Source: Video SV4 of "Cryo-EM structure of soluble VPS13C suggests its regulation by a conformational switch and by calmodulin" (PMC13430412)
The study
The authors examine the structure and regulation of human VPS13C, a very large rod-like protein that carries lipids between the endoplasmic reticulum (ER) and lysosomes, using cryo-EM, biochemistry and live-cell imaging.

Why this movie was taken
It is one of several live-cell tests of whether calcium influences where VPS13C is in the cell. Cultured human RPE-1 cells express an N-terminal fragment of VPS13C (residues 1–1390, which includes the FFAT motif for ER binding) fused to mStayGold (green, left panel) and the calcium indicator R-GECO (magenta, right panel, brighter when calcium rises). Both panels show the same field. 1 μM thapsigargin, a blocker of the ER calcium pump, was added at t = 15 s (frame 4). Spinning-disk confocal imaging at 37 °C, one frame every 5 s, 21 frames; the printed clock (h:min:s) runs from 00:00:00 to 00:01:40. Scale bars 10 μm.

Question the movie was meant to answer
What happens to the calcium signal and to the distribution of the VPS13C fragment over time when thapsigargin is added?

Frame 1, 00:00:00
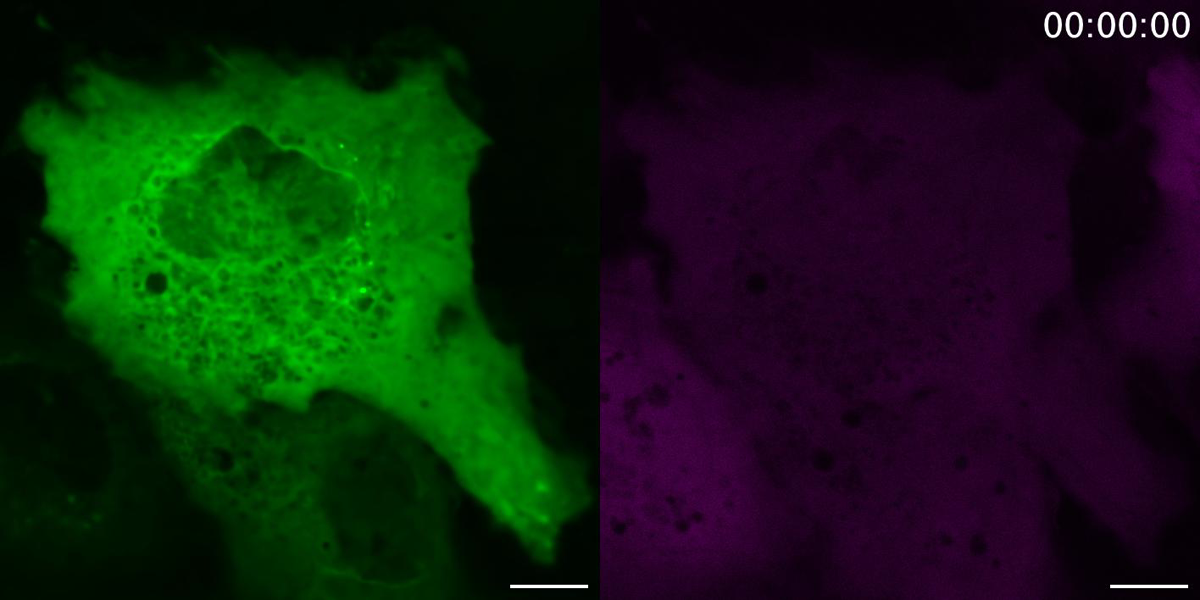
At rest, ER calcium pumps (SERCA) retrieve the calcium that continually leaks from the ER, keeping cytosolic calcium low. Thapsigargin will block those pumps, so the leak, unopposed, should raise cytosolic calcium without a receptor stimulus. The experiment asks whether that rise moves VPS13C, a rod-like bridge thought to let lipids flow between ER and lysosomes. The fragment here keeps the N-terminal part of the rod and the FFAT motif, which in other work binds VAP proteins on the ER. The VAB domain reported to bind Rab7 on lysosomes lies toward the C-terminal end (PMC12081312) and is missing, so this construct mainly tests the ER-binding end.

Before the drug, the central cell is in a low-calcium state: R-GECO is dim and even across it, with no local hot spots. Neighbours differ in brightness, which may reflect indicator expression as much as calcium. The fragment fills the cytosol as a large soluble pool, with a probable membrane-associated share: it traces the nuclear rim, which is continuous with the ER, and marks a few puncta. It also forms a perinuclear meshwork, part of which is simply cytosol between organelles, because R-GECO faintly shows many of the same voids. The fragment is depleted from the nucleus, as expected for a protein this large. The voids are excluded organelles, possibly endolysosomes or lipid droplets, which lack a marker here.

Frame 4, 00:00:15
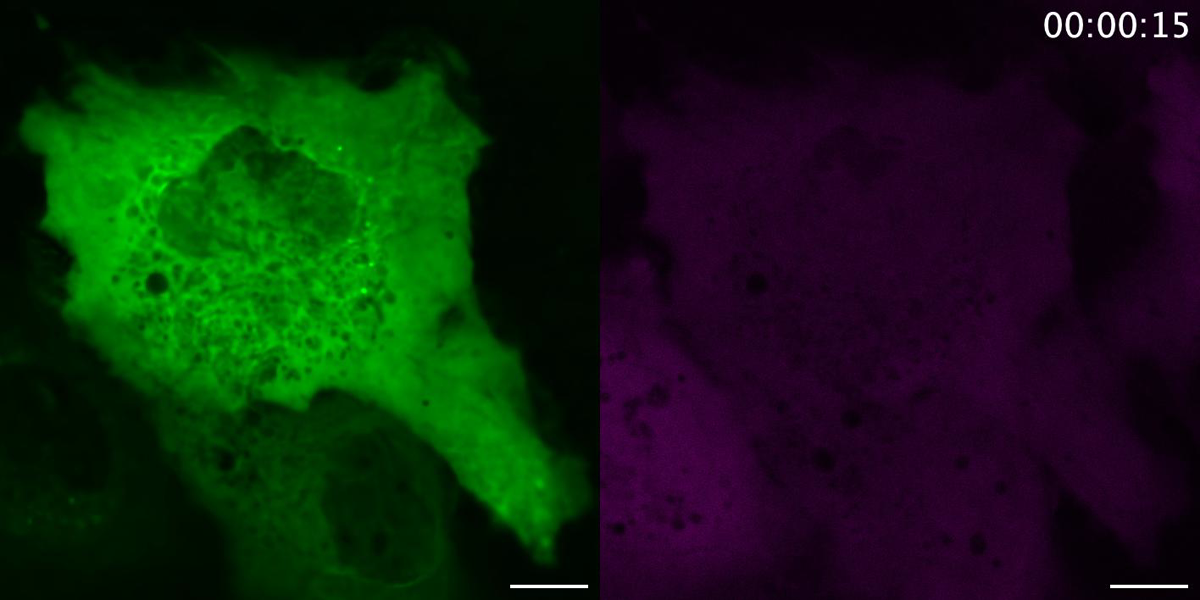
The cell is still at rest as thapsigargin goes in. R-GECO in the central cell stays as dim and even as before, so the ER leak has not yet raised cytosolic calcium detectably. That is expected, because the drug must still mix, cross the plasma membrane and bind the pumps, and calcium must then leak out faster than other clearance routes remove it. The right-hand neighbour is not at such a steady rest: its R-GECO falls by about a quarter over these 15 s, as if it were ending a spontaneous calcium rise, so the cells enter the test in different calcium states.

The fragment keeps its distribution: a large soluble pool, the nuclear rim, the perinuclear meshwork and a few persistent puncta. The meshwork reshuffles every few seconds, probably through normal ER and organelle movement plus small focus changes, which sets the background against which any response must be judged. Beside the nucleus, the fragment outlines several voids from the start, so any membrane association they show precedes the drug. Those rims could be fragment on the organelle surface or on ER wrapped around it; without organelle markers the two cannot be separated.

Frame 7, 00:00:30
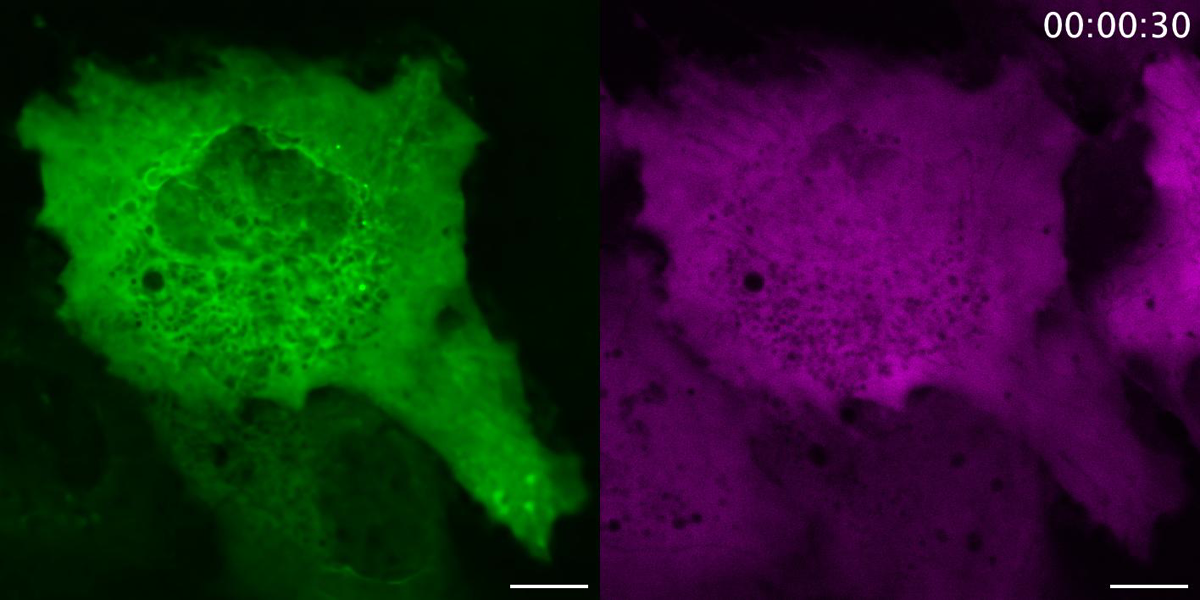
The ER is now losing calcium into the cytosol faster than the cell can clear it, as expected once thapsigargin stops SERCA from returning the leak. R-GECO in the central cell rises slightly within 5 s of drug addition, then climbs more steeply, reaching nearly three times its resting signal by 30 s. The rise includes the whole cell but leads around and over the nucleus and lags in the lower-right extension. The central region may simply hold more ER per volume of cytosol, or calcium-sensitized IP3 receptors there might open first. The right-hand neighbour responds sooner, more than doubling within 5 s and levelling by 30 s, while the one at lower left brightens only modestly, so timing varies between cells, perhaps with drug arrival or leak rate. The perinuclear voids stand out because the indicator brightens around them, not because new organelles formed.

The fragment has not followed. Its fine structure becomes slightly crisper at 20 s, before most of the calcium rise, in the same step that displaces all the cells together, so drug addition probably nudged the focus. The peripheral soluble pool stays within about 2% of its resting level, which gives no sign of fragment leaving the cytosol for membrane.

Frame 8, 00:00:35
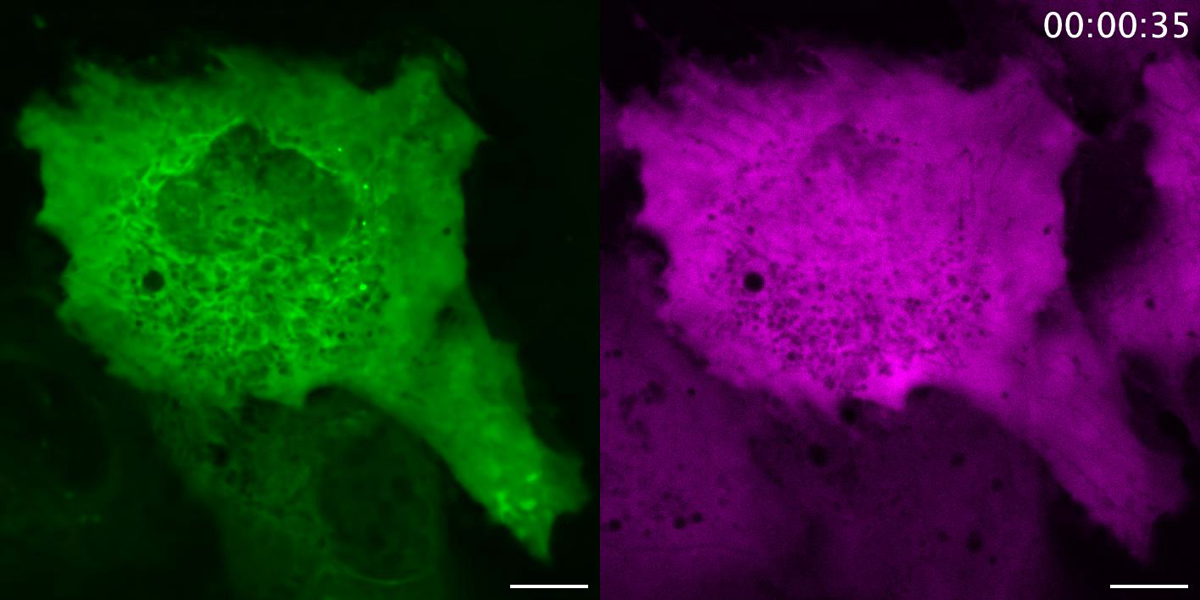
Calcium in the central cell rises at its fastest: R-GECO gains almost as much in these 5 s as in the previous 15. The rise is not simultaneous. The region around and over the nucleus is already at about three quarters of its eventual increase, while the lower-right extension is below half and crosses its half-way level roughly 5 s later. This fits release that starts in the ER-rich cell centre and spreads or relays outward, although a slower local leak in the extension would look the same. The steepening may reflect progressive SERCA block, calcium-induced opening of IP3 receptors, or the indicator's cooperative calcium binding; the movie cannot separate these. The right-hand neighbour, which rose first, is already dimming, so its clearance, probably by plasma-membrane calcium transport and mitochondria, now outpaces release. The lower-left cell rises slowly, with no sign of a peak.

The VPS13C fragment shows no added shift as calcium surges. Individual strands left of and over the nucleus change place, but the meshwork is no more contrasted overall than at 30 s and the peripheral soluble pool does not dim further. The strands therefore look like ordinary turnover, not soluble fragment moving onto membrane.

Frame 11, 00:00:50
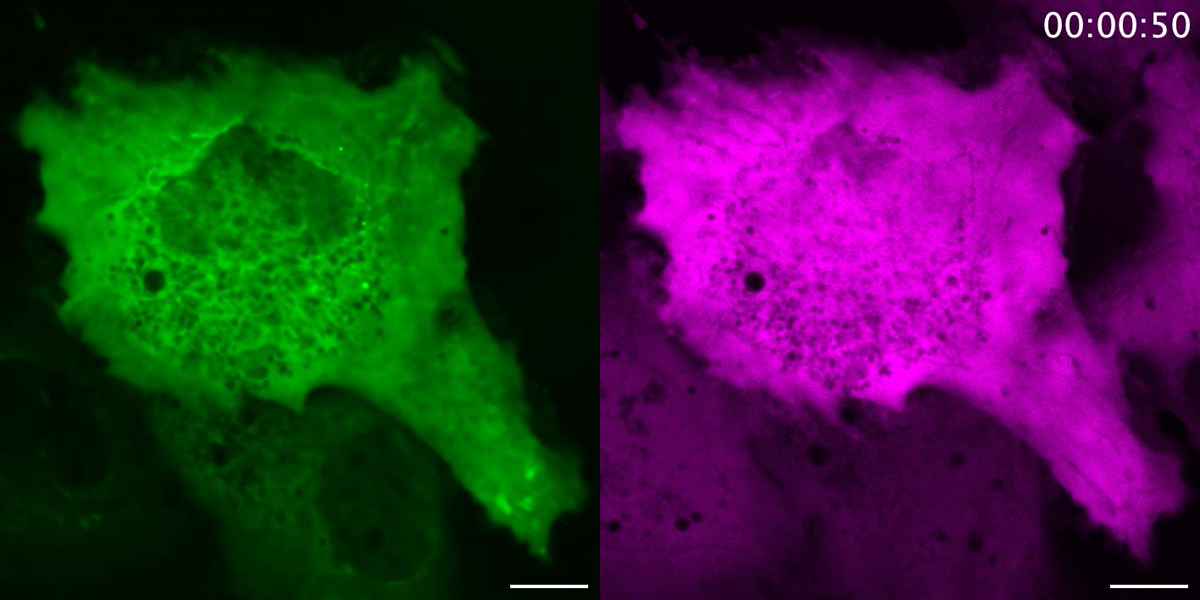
Calcium supply and removal in the central cell approach balance. R-GECO still climbs after 35 s but by less in each frame, levelling in the cell body at 45–50 s. The lower-right extension lags, still gaining a little at 50 s; its signal is not saturated, so display clipping does not explain the slowdown. Faster clearance by plasma-membrane transport and mitochondria at high calcium is a likely cause. The ER need not be close to empty: in HEK-293 cells, the cytosolic signal peaks after thapsigargin with the ER only about 6% depleted (PMC10083721). Calcium entry triggered by store depletion may help sustain the level, but this movie cannot isolate it. The right-hand neighbour keeps dimming, so it is further through its own rise and recovery, while the lower-left cell is still rising slowly.

The VPS13C fragment keeps its perinuclear meshwork, outlining many small voids beside and over the nucleus, with faint strands at the upper-right periphery. The large soluble pool is as bright as before the drug, and the meshwork is no more prominent than at 30–35 s. R-GECO has gained about 90% of its resting-to-peak change since addition without a matching move of fragment to membrane.

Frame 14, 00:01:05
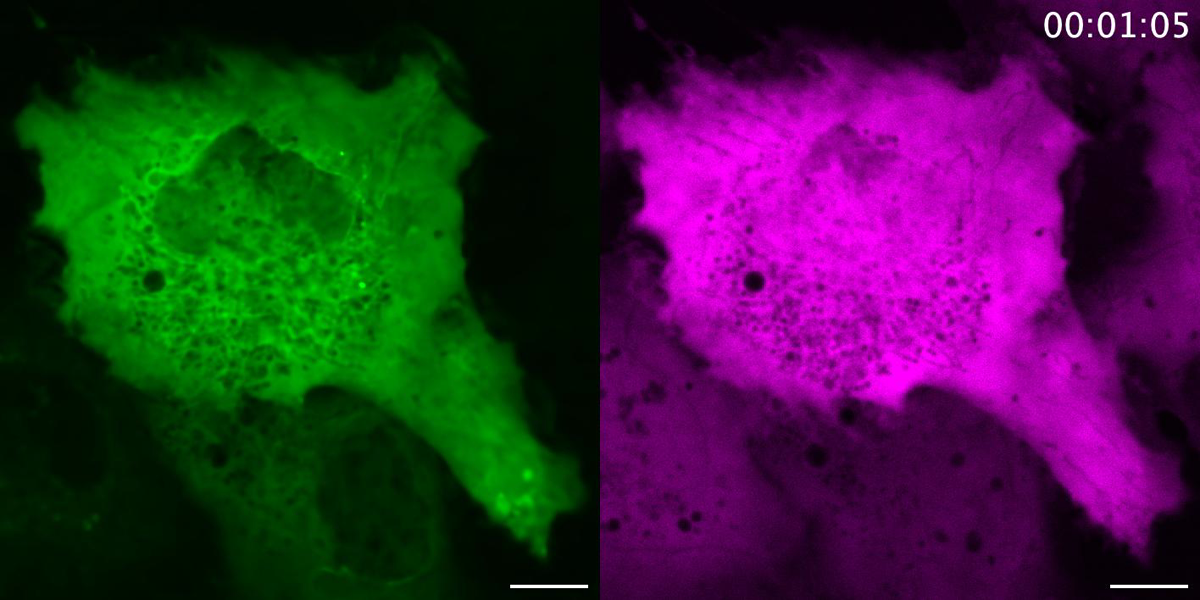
The central cell now holds its high-calcium state: R-GECO peaks at about 55 s and is still within a few percent of that at 65 s throughout the cytosol and over most of the nucleus, while the late-responding extension only now reaches its maximum. With SERCA blocked, calcium cannot be efficiently returned to the ER, so continued leak, perhaps joined by store-operated entry, probably balances export and mitochondrial uptake. The right-hand neighbour keeps dimming, whereas the lower-left cell keeps brightening, so three cells in one field are in three phases of the response.

Sustained calcium does not empty the soluble VPS13C pool, which still fills the periphery. The fragment's perinuclear network is redrawn from frame to frame, with curved strands outlining voids to the nucleus's upper left, but it turns over at the same pace as before the drug and does not grow. Many voids below the nucleus also appear in R-GECO, a soluble indicator, so part of the meshwork is cytosol between organelles. The nuclear rim and bright puncta have no such R-GECO counterpart, so they better support true membrane association, but both predate the drug.

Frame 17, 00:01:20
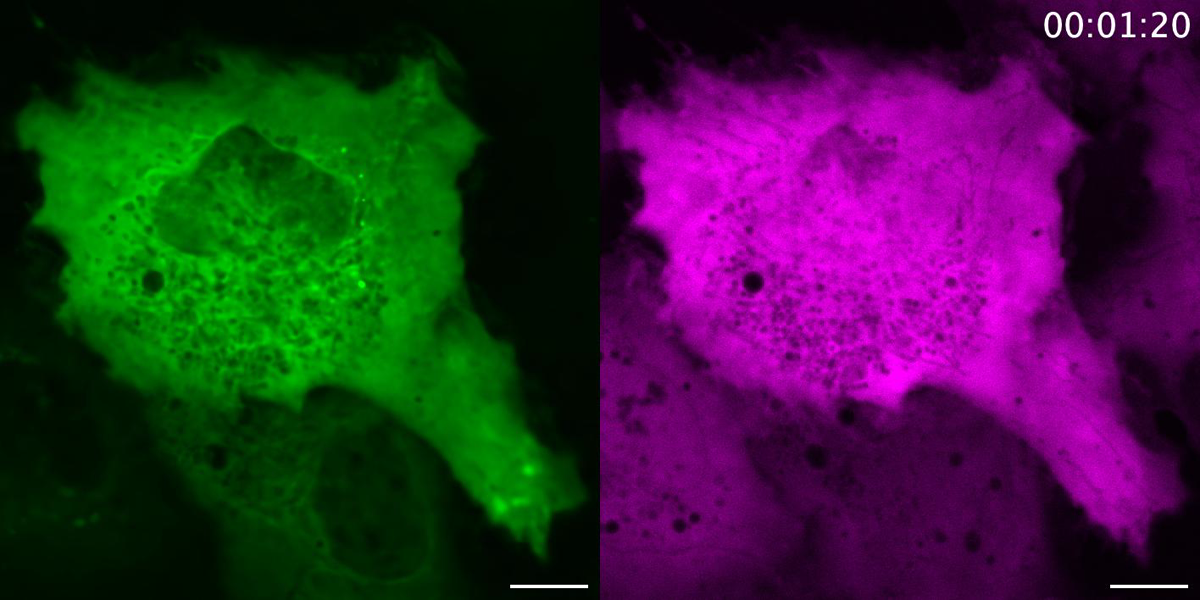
Calcium removal now slightly outpaces supply in the central cell. R-GECO falls gently from 65 to 80 s across the cytosol, the area over the nucleus and the unsaturated lower-right extension, but keeps about 90% of its rise. Plasma-membrane transport and mitochondria probably keep clearing calcium, while a shrinking ER leak might contribute; any store-operated entry is not enough to hold the peak. The lower-left neighbour does the opposite and brightens through the same frames, so bleaching is unlikely to be the main cause of the central cell's fall, and that cell is still early in a slow response.

The VPS13C fragment keeps its pattern. At 75 s the strands at the nucleus's upper left are hard to see and the nuclear outline of the weakly expressing cell below also blurs, but at 80 s both are back, with strands again outlining voids. A change shared by two cells and reversed in 5 s is most simply a focus wobble, not fragment leaving membrane. The nuclear rim, nearby puncta, bright spots in the extension and the large soluble pool all persist, so sustained high calcium brings neither measurable recruitment nor release.

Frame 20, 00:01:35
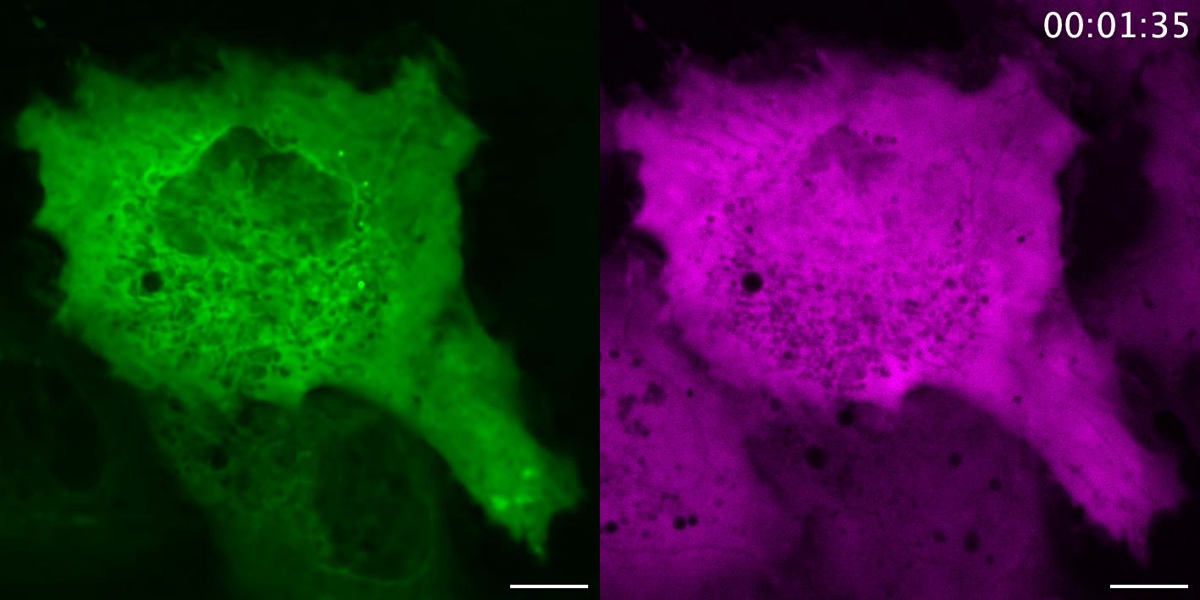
The central cell clears calcium faster than leak and entry replace it, and the imbalance is growing. R-GECO falls slowly at first after 80 s, then faster from 90 to 95 s, throughout the cytosol, over the nucleus and in the extension, leaving about three quarters of the rise. With SERCA blocked, the decline probably reflects export across the plasma membrane, mitochondrial uptake and perhaps a waning ER leak. The lower-left neighbour continues to brighten, now to about twice its resting signal, which makes bleaching an unlikely cause and shows that its calcium is still climbing while the central cell recovers.

Meanwhile, the VPS13C fragment holds its distribution. Nuclear rim, ringed voids and strands at the nucleus's upper left remain visible at 95 s, as they were at 80 s, with individual strands shifting from frame to frame. Neither the prominence of the perinuclear network nor the soluble pool follows the falling calcium, so this interval shows no sign of fragment leaving or joining membrane.

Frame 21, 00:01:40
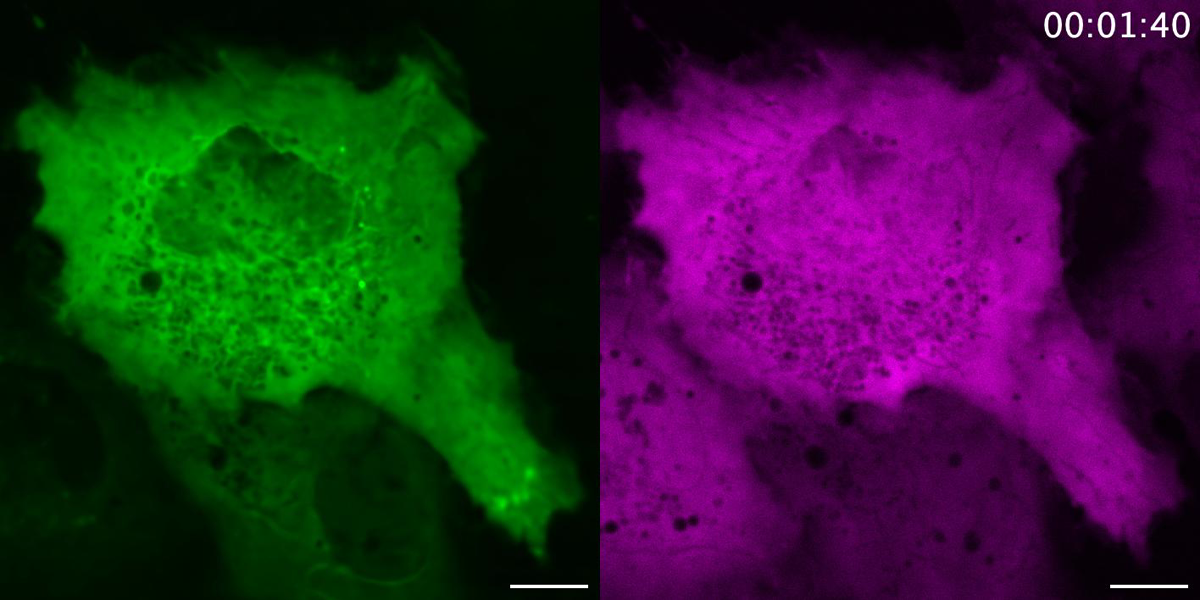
The central cell's recovery continues at the faster pace of the previous frame: R-GECO loses about another 8% of its peak rise in 5 s and ends with roughly two thirds of that rise remaining. Export and mitochondrial uptake clearly outpace the ER leak and any entry while SERCA is blocked, but rest is still far off. The lower-left cell reaches its brightest level of the movie.

The VPS13C fragment keeps its bright nuclear margin, ringed voids, puncta and soluble pool. Small voids show over the nucleus in both the fragment and R-GECO, as they have in earlier frames, so they are organelles above or below the nucleus displacing cytosol, not a new fragment pattern.

Across the movie, thapsigargin produces a large calcium rise that reaches the whole central cell, a plateau and a partial decline, whereas the fragment's soluble pool stays within about 3% and its perinuclear network changes only slightly, in a step at drug addition. Fragment spots near the tip of the extension look brighter from that same step, and the tip then narrows a little, possibly a small calcium-triggered contraction or ordinary edge movement. This cell shows no relocation that follows calcium. In a companion recording, full-length VPS13C also keeps its organelle rings through a thapsigargin-induced calcium rise.

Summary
The ER continually leaks calcium, and SERCA normally pumps it back. Before thapsigargin was added at 15 s, R-GECO in the central cell was dim and even. With SERCA blocked, the leak was probably no longer matched by return, and calcium rose throughout the cytosol and over the nucleus: slightly by 20 s, clearly by 30 s, fastest from 30 to 35 s. The rise led around the nucleus and reached its half-way level about 5 s later in the lower-right extension. It levelled off at about 50–65 s, then declined with increasing speed to 100 s, when about two thirds of the peak R-GECO rise remained. Plasma-membrane transport and mitochondria probably did the clearing, and store-operated entry may have helped sustain the level. The ER need not have emptied: in HEK-293 cells, the cytosolic peak comes with the ER only about 6% depleted (PMC10083721).

The VPS13C fragment filled the cytosol as a large soluble pool throughout, with a share on the nuclear rim and puncta from the start. Its perinuclear meshwork kept reshuffling at the same pace before and after the drug. Part of this meshwork is cytosol between organelles, because R-GECO shows many of the same voids.

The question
The calcium half is answered clearly: thapsigargin causes a large rise across the central cell (compare 0, 30 and 50 s), a plateau to about 65 s and a partial decline (80 and 100 s).

For localization, this cell gives a negative answer within the limits of the recording. The peripheral soluble pool stays within about 3% of its resting level. The meshwork becomes slightly crisper in one step at 20 s, when all the cells shift together at drug addition and calcium has barely risen; it then does not follow calcium up or down. Moving even 2% of the fragment onto the existing strands should have raised their contrast by about a third, several times more than any change seen. Calcium-dependent recruitment of that size is therefore unlikely here, although a smaller or differently placed shift cannot be excluded without an ER marker, a vehicle control or more cells. Full-length VPS13C in a companion recording likewise keeps its organelle rings through a thapsigargin-induced calcium rise, whereas the lysosome-damaging agent LLOMe brightens VPS13C at ring-shaped organelles over tens of minutes.

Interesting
Neighbouring cells respond on different schedules. The right-hand cell, already falling from a raised signal before the drug, more than doubles within 5 s, peaks at 25–30 s and recovers early, while the lower-left cell brightens slowly to about twice its resting signal and is still rising at the end. Leak rate, drug arrival, store filling or calcium clearance could differ. I am confident of the difference, not the cause. Test: track many cells with an ER calcium sensor, with and without external calcium.

Calcium rises about 5 s later in the extension than around the nucleus. Release might start in the ER-rich centre and relay outward through IP3 receptors, or the extension might simply hold less ER. Confidence is high in the delay and low in its cause. Test: image faster, with an ER marker and with IP3 receptors inhibited.

Fragment spots near the tip of the extension stand out more from 20 s onward, and the tip then narrows slightly. The spots appear in the same step as the shift at drug addition, so membrane folds entering focus are more likely than calcium-responsive contacts; the narrowing could be weak contraction or ordinary edge movement. Confidence is low. Test: label ER, Rab7, LAMP1 and plasma membrane, and take z-stacks with vehicle controls.

